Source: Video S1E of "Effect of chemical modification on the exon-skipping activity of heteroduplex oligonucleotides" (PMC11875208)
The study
The authors pair locked nucleic acid (LNA)-based splice-switching oligonucleotides (SSOs) with complementary strands of different chemistry, linkage and length, and test how the complementary strand's design affects exon skipping and behaviour inside cells.

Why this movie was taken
It is one of a set comparing complementary-strand designs, with single-stranded SSO and reagent-only controls. HEK293 cells were transfected with 10 nM duplex using Lipofectamine RNAiMAX. Here the complementary strand is R6: RNA-based, with phosphorothioate linkages at its 5′ and 3′ ends plus LNA modifications, intended to increase nuclease resistance. Green: 6-FAM on the SSO; red: Alexa 647 on the complementary strand; yellow: both signals together; grey: phase contrast. One merged panel, a single field of view, 20× magnification. Imaging began immediately after transfection, one image every 30 min until 24 h. No clock is printed. Scale bar 100 µm.

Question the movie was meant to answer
Where in the cells do the SSO and its complementary strand appear over 24 h, and does either signal change with time?

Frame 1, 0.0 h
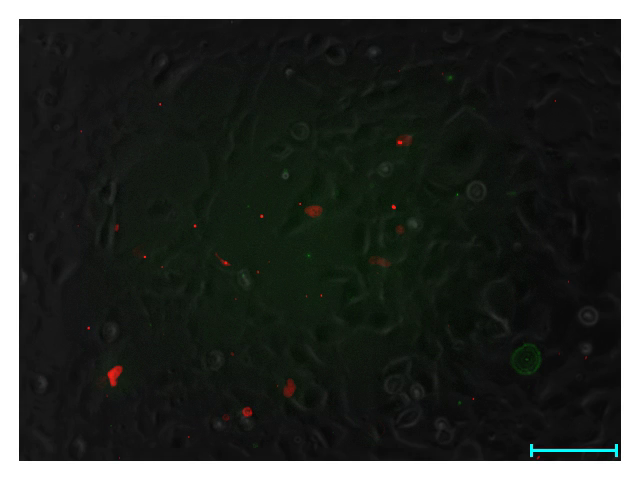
HEK293 cells have just received lipid complexes carrying a two-strand drug. The SSO must reach the nucleus and base-pair with its target pre-mRNA so that the spliceosome skips an exon. In other transfected cells, lipoplexes adhere to the membrane, are endocytosed and occasionally leak cargo into the cytosol, from which oligonucleotides can enter the nucleus rapidly [PMC4482072]. The SSO must also be freed from its complement. R6's end phosphorothioates and LNA should slow nuclease attack, but LNA pairing may also hold the duplex together. The movie asks whether the strands travel together and persist.

At the start, most cells carry no clear signal. The complementary strand appears as scattered puncta, probably lipoplexes on cells or in early endosomes, and already fills about six bodies, several of them oval and nucleus-sized, some with darker patches that could be nucleoli. This suggests very early release in a minority of cells, although leaky, dying cells could also stain this way. The SSO cannot yet be compared with it: no SSO speck lies within about 6 µm of a complement punctum, although annealed lipoplexes should carry both, and around the brightest complement-filled body the SSO is only a broad, blurred glow. This SSO image was probably focused off the cells, and its ringed round body is probably a floating clump. The mismatch is therefore no evidence of strand separation.

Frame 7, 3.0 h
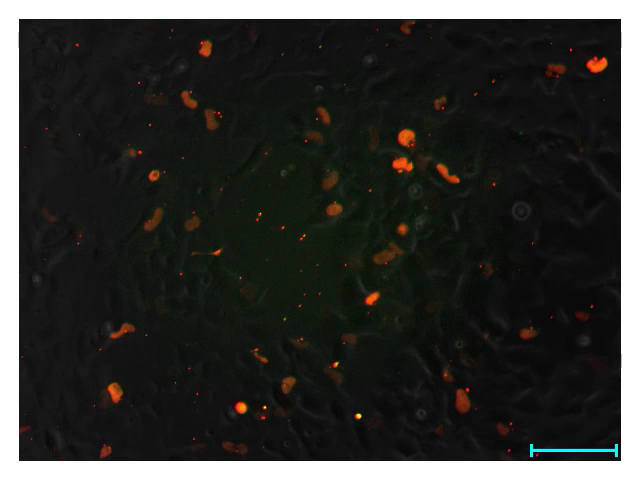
Both strands are now entering nuclei, one cell at a time. The handful of filled bodies has grown to about thirty clear ones plus fainter ones, most carrying SSO and complement signal together. Individual nuclei go from dark to bright within one 30-min interval, often with puncta beside them, then stay filled. That abrupt, cell-by-cell onset fits an endosome rupturing and releasing a bolus that diffuses through nuclear pores, rather than slow leakage; differing brightness probably reflects how much escaped.

Many puncta still look dominated by the complement, as expected if acidic endosomes dim 6-FAM, while neutral nucleoplasm lets it shine. Shared nuclear signal fits an R6 duplex surviving delivery, but separated strands in the same nucleus would look identical. In Huh-7 cells, a related heteroduplex separated in early endosomes and both strands were still released [PMC7933600], so arriving together does not prove pairing.

The bodies that showed only complement at the start all carried SSO by 0.5 h, even those whose complement signal barely changed, and most SSO specks then overlapped complement puncta. A change shared by separate cells fits an out-of-focus first SSO image better than late SSO arrival. Their persistence makes dying cells a weaker explanation for most of them.

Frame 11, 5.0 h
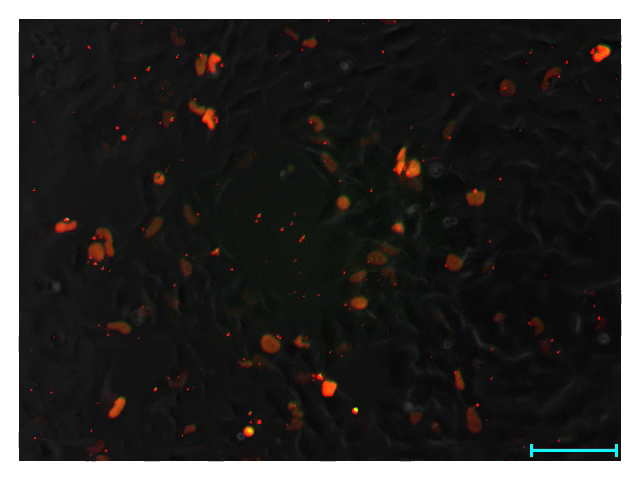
Nuclear delivery is still spreading by recruiting new cells, while nuclei already loaded keep both strands. A large nucleus low in the centre fills by 3.5 h, a cluster of three on the left by 4.0 h and another, right of centre, by 4.5 h. Each goes from dark to visibly lit within one interval, which again favours discrete endosomal escape.

One nucleus near the bottom shows that delivery to a single cell can come in steps. It is faint beside a dual-labelled punctum at 3.0 h, fills by 3.5 h and holds steady to 4.5 h. By 5.0 h its complement signal has more than doubled and its SSO signal has about doubled, with no change in nuclear area, so a second release explains this better than the cell rounding up and concentrating what it held. Conversely, a thin, bright nucleus loses roughly a quarter of its signal by 3.5 h as it bends into a kidney shape of similar area; a change in height or focus could do this, so brightness is an imperfect measure of dose. Puncta sit in its notch, probably retained in perinuclear endosomes.

Puncta in the smooth central patch barely move, suggesting lipoplexes stuck to the dish. The strands still overlap in nuclei; thin SSO-only rims probably reflect channel offset, not separation.

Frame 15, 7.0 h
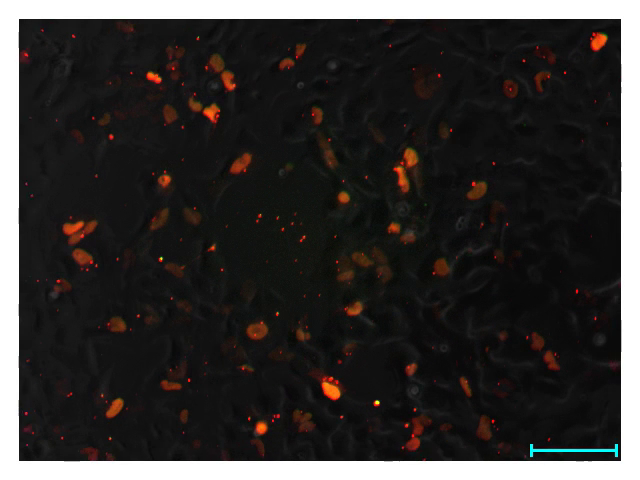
Escape from endosomes is continuing, and a second nucleus now shows delivery to a single cell coming in steps. On the upper left edge of the smooth central patch, a nucleus holds only a faint signal from 5.0 to 6.5 h, has a dual-labelled punctum beside it from 6.0 h, then is brightly filled with both strands by 7.0 h. It stays broad and oval, so a second, larger release explains this better than compaction does. The punctum is probably cargo on or inside that cell, though a link to the release is only a guess.

Elsewhere, cells still join at low doses: a dim nucleus at upper left brightens by 5.5 h, and fainter neighbours appear by 6.0 to 6.5 h. A small, intense two-lobed body there at 7.0 h could be a condensed nucleus or a clump of complexes.

Most loaded nuclei retain both strands, with no consistent shift toward either. R6 therefore shows no obvious early loss, but retained labels cannot prove that the strands are intact or paired.

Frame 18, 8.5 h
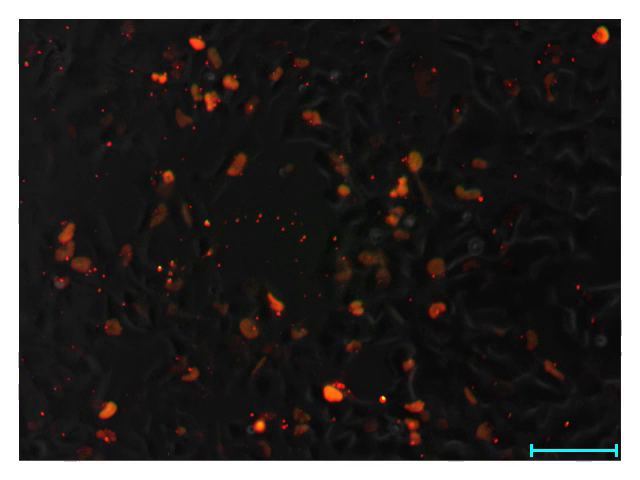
Endosomal release is still bringing new cells into the loaded population more than 7 h after transfection. Beside the lower edge of the smooth central patch, a nucleus with no counterpart at 7.0 h fills by 7.5 h with puncta next to it, then stays lit as it stretches and shifts, while a faint neighbour stays faint. Another lights up near the top by 7.5 h and brightens by 8.0 h, and a third, right of centre, fills only between 8.0 and 8.5 h. This spread probably reflects differences in when cells take up complexes and when individual endosomes rupture.

Several puncta carrying both labels appear at 8.0 h around the left side of the patch and remain at 8.5 h. They may be lipoplexes newly settled from the medium, where near-neutral pH would leave 6-FAM visible; recently internalised cargo could look similar. Uptake may therefore still be supplying later releases.

Older nuclei mostly keep both labels, with no clear sign of R6 disappearing ahead of the SSO.

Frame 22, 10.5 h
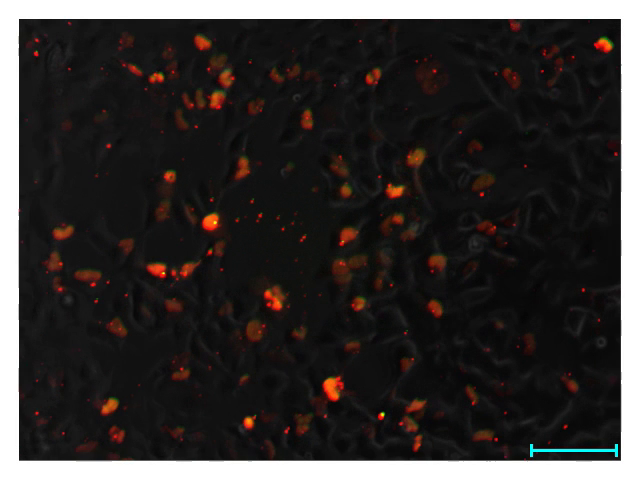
Newly arrived complexes are now probably releasing cargo into cells, and three nuclei tie this to particular puncta. Beside a dual-labelled punctum left of the smooth central patch, a nucleus lights up by 9.0 h. Higher up on the patch's left edge, another such punctum stays put from 8.5 to 10.0 h, then a round, nucleus-sized body fills around it by 10.5 h. To the right of the patch, a faint nucleus that has had puncta at its edge since 9.0 h brightens by 10.5 h, another case suggesting stepwise delivery. This strengthens the link between puncta and release, though without a membrane marker overlap could be chance. The puncta remain afterwards, so probably only part of their cargo escapes.

A nucleus below the patch becomes multilobed; deformation, overlap or fragmentation are all possible.

Loaded nuclei still retain both strands. A compact body near the bottom shows displaced labels only at 10.0 h, fitting motion between exposures rather than strand separation.

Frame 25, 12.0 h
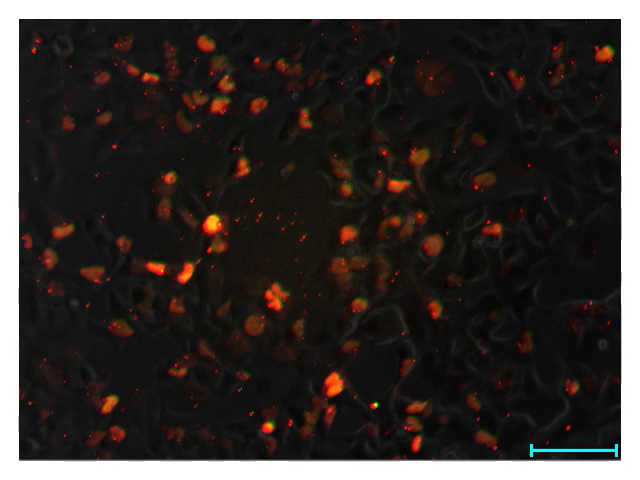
Endosomal escape is still adding cells at around 11 h, but the most informative change is a shift in strand balance within one cell. The round body on the left edge of the smooth central patch, which filled around a dual-labelled punctum by 10.5 h, gains about 40% more SSO signal at its core by 11.0 h and keeps it raised. The complement there is already at the display ceiling at 10.5 h, and the complement-bright area also grows by 11.0 h, so the complement is clipped rather than visibly lost. Further release is the simplest cause; 6-FAM recovering as packed or acidic cargo disperses could add to it. Slight haze adds to the SSO background, but neighbouring nuclei show no comparable shift, so general R6 loss is not supported.

At upper left and below the patch, faint nuclei appear by 11.0 h and persist. Left of the patch, a nucleus brightens as it narrows by 11.0 h, so release and compaction are hard to separate.

The multilobed nucleus below the patch keeps its lobes without dispersing, making rapid apoptotic fragmentation less likely; deformation or overlapping nuclei remain possible.

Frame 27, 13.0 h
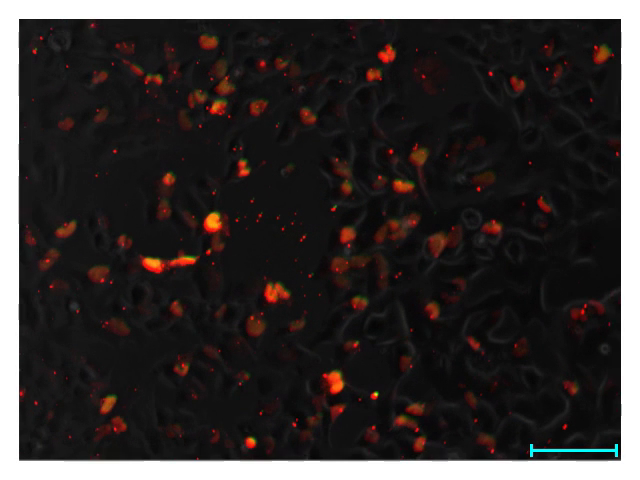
Endosomes are still releasing cargo at 12 to 13 h, and the newest nuclei are richer in complement than the older ones. Near the top, a site with little but puncta at 12.0 h is a dim body by 12.5 h and a bright, lobed nucleus by 13.0 h. At the far right, curved, nucleus-sized bodies fill around puncta by 12.5 h, and a slender body lights up higher on that side. Low dose does not explain their weak SSO signal: the one near the top has about half the SSO of older nuclei equally bright in complement. Cargo that lost 6-FAM signal while waiting, or released free complement, could explain it; weaker SSO detection toward the right edge may add there.

The round body left of the smooth patch stays SSO-rich after the background haze clears, so haze alone cannot explain its earlier shift. Several faint nuclei dim, including the large one near the top, but a falling image baseline as the haze clears probably contributes, so strand loss is unproven.

Two bright nuclei left of the patch swing end to end, so their cells are evidently still motile; the left one gains SSO by 13.0 h while its complement sits at the display ceiling. A compact body near the bottom shifts a long way, suggesting a loosely attached cell or debris.

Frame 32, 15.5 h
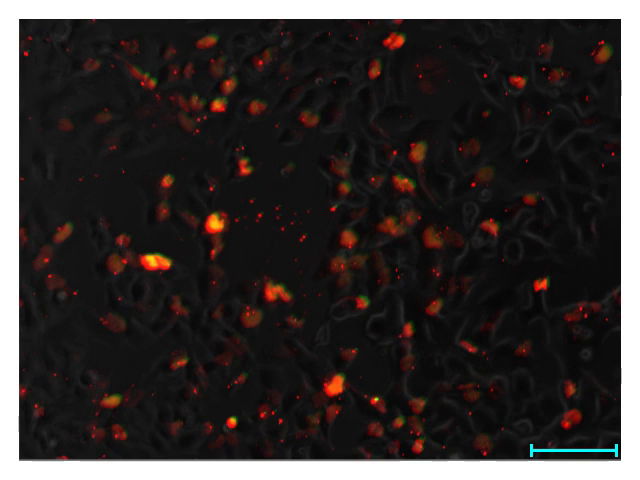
Endosomes are still releasing cargo at around 14 h, while the brightest pair of loaded nuclei shows how a clipped signal can change the apparent strand balance. Those two nuclei, left of the smooth central patch, draw together by 13.5 h and lie side by side from 14.0 h. The left one keeps gaining SSO to about 14.5 h, a rise already under way before the two met, while its complement stays at the display ceiling. Further release, compaction or overlap would raise both labels, but only the SSO can visibly gain. Saturation therefore explains this shift, and the similar one in the round body nearby, without complement loss, which an SSO rise alone would not indicate.

New bodies fill right of the lower centre and near the lower right corner by 13.5 h, and at the far right by 14.0 h, where a punctum sat at 13.5 h. All persist, and the lower-right one is complement-dominated, repeating the pattern of recent arrivals.

The multilobed nucleus still has not dispersed, five hours on, further weakening rapid apoptosis. Most older nuclei retain both labels, with no general loss of R6 signal.

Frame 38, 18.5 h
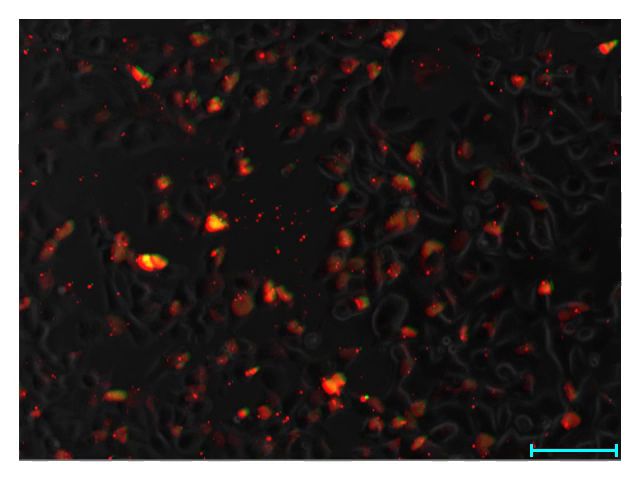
Endosomes are still releasing cargo at 16 to 18 h. Near the bottom, a faint, punctate site at 15.5 h becomes a filled nucleus-sized body by 16.0 h that persists. Right of the smooth patch, a site with puncta is at most faint at 18.0 h and clearly filled by 18.5 h. At upper left, a dim, puncta-studded nucleus brightens in both labels by 17.5 h, while the rest of the field is dimmer; it stays elongated, but narrowing may contribute.

Other changes are mechanical. In the upper right corner, a broad nucleus becomes compact and intense by 16.5 h; its area nearly halves while its total complement signal stays about the same, as condensing or rounding predicts. Right of the lower centre, a nucleus flattens against a large pale outline by 16.0 h, perhaps pushed by a swelling vacuole or neighbour.

The multilobed nucleus opens into two bodies by 17.0 h, favouring two nuclei or a deep cleft.

Nuclei and dish-bound puncta dim together at 17.0 to 17.5 h and recover at 18.0 to 18.5 h, which is an imaging change, not strand loss. A lower-centre punctum shows an SSO spot beside a complement spot throughout, matching the constant channel offset; it carries both labels, and most nuclei keep both.

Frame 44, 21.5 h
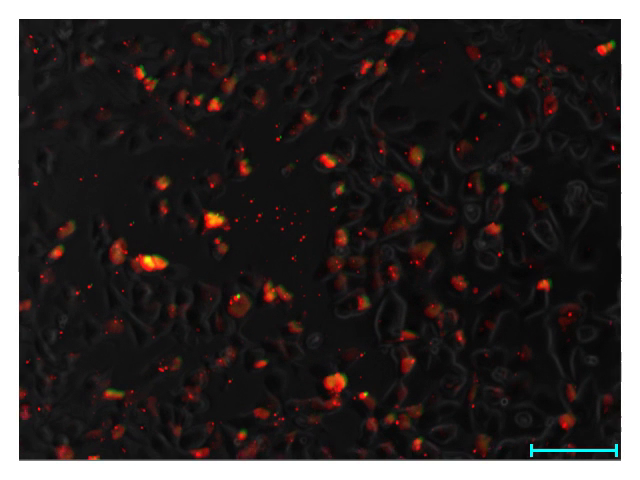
Endosomes are probably still releasing cargo after 18.5 h. A body at the upper right appears faintly by 19.0 h and clearly by 19.5 h, and a lobed one right of centre fills between 21.0 and 21.5 h. At the right edge of the smooth patch, a compact body with both labels is bright by 20.0 h and stays so, though a faint nucleus rounding up there could look similar. Right of the lower centre, a nucleus that is dim from 19.0 to 21.0 h, with puncta on it, brightens by 21.5 h without narrowing, another sign of stepwise delivery. A complement-dominated, hollow body at the upper right persists from 19.0 h, perhaps cytoplasmic cargo around an unfilled nucleus.

The large, dim nucleus near the top strengthens to 20.0 h and loses its diffuse signal by 21.5 h, leaving puncta. Because the background haze rises and clears in step, this does not establish loss of labelled strands.

The lower-centre punctum still carries both labels once the constant channel offset is allowed for, so local complement loss is not supported. A similar dual-labelled punctum appears on a large nucleus below the patch only at 21.5 h, perhaps newly arrived cargo. Bright nuclei still retain both labels.

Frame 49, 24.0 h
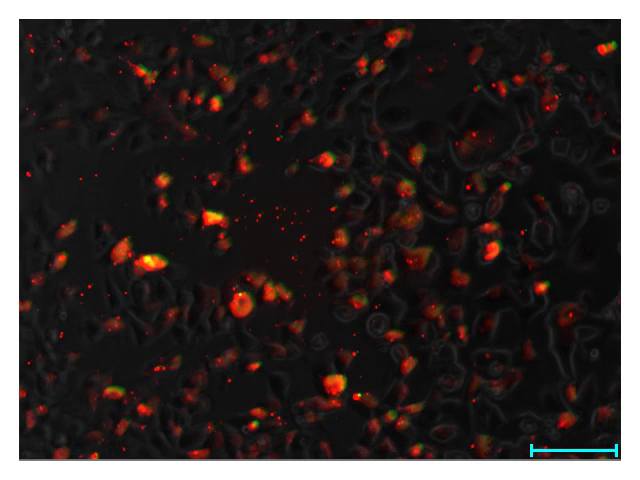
Endosomes are apparently still releasing cargo at the end of the day. The clearest case is the large, weakly loaded nucleus below the smooth central patch. It stays dim through 23.0 h with an SSO-bright, dual-labelled punctum on it, then brightens by 23.5 h while staying broad, with an unfilled centre that may be a nucleolus by 24.0 h. The whole image also brightens, but from 22.0 to 24.0 h this nucleus gains about 1.7-fold in complement against about 1.3-fold for dish-bound puncta, and its SSO rises too. A second release explains this better than compaction or imaging, and the punctum may have been cargo in a less acidic, leaking endosome. Near the lower left, a lobed body fills by 22.5 h where little but puncta lay before. A faint neighbour of the large nucleus strengthens by 23.5 h, and a body right of the patch lights up only at 24.0 h.

The lower-centre punctum keeps both labels, displaced like the nuclear rims, so channel offset is enough to explain its two spots.

Over 24 h, both strands accumulate mainly in nuclei, with persistent puncta and no general R6 loss. Whether they remain paired or active is not shown.

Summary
Lipid complexes bring the SSO–R6 duplex to HEK293 cells, probably by endocytosis, and cargo escaping endosomes can diffuse into nuclei, where the SSO must act. At 0 h, complement puncta and about six complement-filled bodies were visible; the first SSO image was probably out of focus, and those bodies carried both labels by 0.5 h. Clear labelled bodies rose from about 30 at 3 h to 47 at 7 h, 74 at 12 h and 90 at 24 h. Individual nuclei often filled within one 30-min interval, which fits discrete endosomal escape, although no endosome marker shows rupture directly. New nuclei kept appearing until 24 h, probably because uptake and escape differ in timing between cells. Some already loaded nuclei brightened again without narrowing, at 5.0, 7.0, 21.5 and 23.5 h, suggesting further release. Puncta persisted throughout, some apparently stuck to the dish and others probably cargo that never escaped. Bright nuclei retained both labels. The large, dim nucleus near the top faded overall after 12 h but flickered with image brightness and haze, so strand loss there is unproven.

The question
The movie answers this partly. Both labels accumulate mainly in nuclei, with additional puncta on or around cells: compare 0.5, 7 and 24 h. Labelled nuclei increase fastest in the first hours, steadily to 12 h and slowly afterwards. Both signals persist to 24 h, with no general loss of R6 signal. The drift runs the other way: median nuclear SSO relative to complement falls from about 0.33 at 3 h to 0.20 at 24 h in display units, partly because the image baseline drops near 13 h and partly because late arrivals carry less SSO. No segmented nucleus here had more SSO than complement signal at any time sampled from 2 to 24 h, whereas in one companion movie most did; that design is unlabelled and display settings may differ, but it shows that the assay can reveal unequal strands. What appears to be the reagent-only control shows no signal. SSO-edged nuclei reflect channel offset. Overlap cannot show whether strands remain paired or intact, or whether exon skipping occurs. In Huh-7 cells a nuclease-resistant complement stayed mostly paired in nuclei and weakened silencing [PMC7933600], so R6 retention need not mean better activity.

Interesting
Repeated release into one cell: the nucleus near the bottom more than doubled its complement signal at 5.0 h with unchanged area, and others stepped up at 7.0, 21.5 and 23.5 h, so early dose may not predict final dose. Repeated releases were seen for siRNA lipoplexes [PMC4482072]. Confidence is moderate to high. Galectin-9 imaging every minute could link each step to endosomal damage.

SSO-weighted bright nuclei: a round body left of the smooth patch shifted by 11.0 h, and a nearby nucleus followed from about 13 h. Their complement was already at the display ceiling while SSO kept rising, so saturation is the likeliest cause. Confidence is moderate to high. Unsaturated separate channels and a FRET pair would settle it.

Late arrivals poor in SSO: nuclei filling at 1 to 3 h showed an SSO-to-complement ratio near 0.25, those filling at 12.5 to 15 h near 0.13, below older nuclei of similar brightness (0.23). Loss of 6-FAM signal in waiting complexes, by acid, degradation or repeated illumination, or release of free complement could explain this. Confidence is moderate for the trend, with few nuclei per interval and uneven detection across the field, and low for the cause. Swapped dyes, a pH-insensitive SSO label and a control imaged only late would test it.

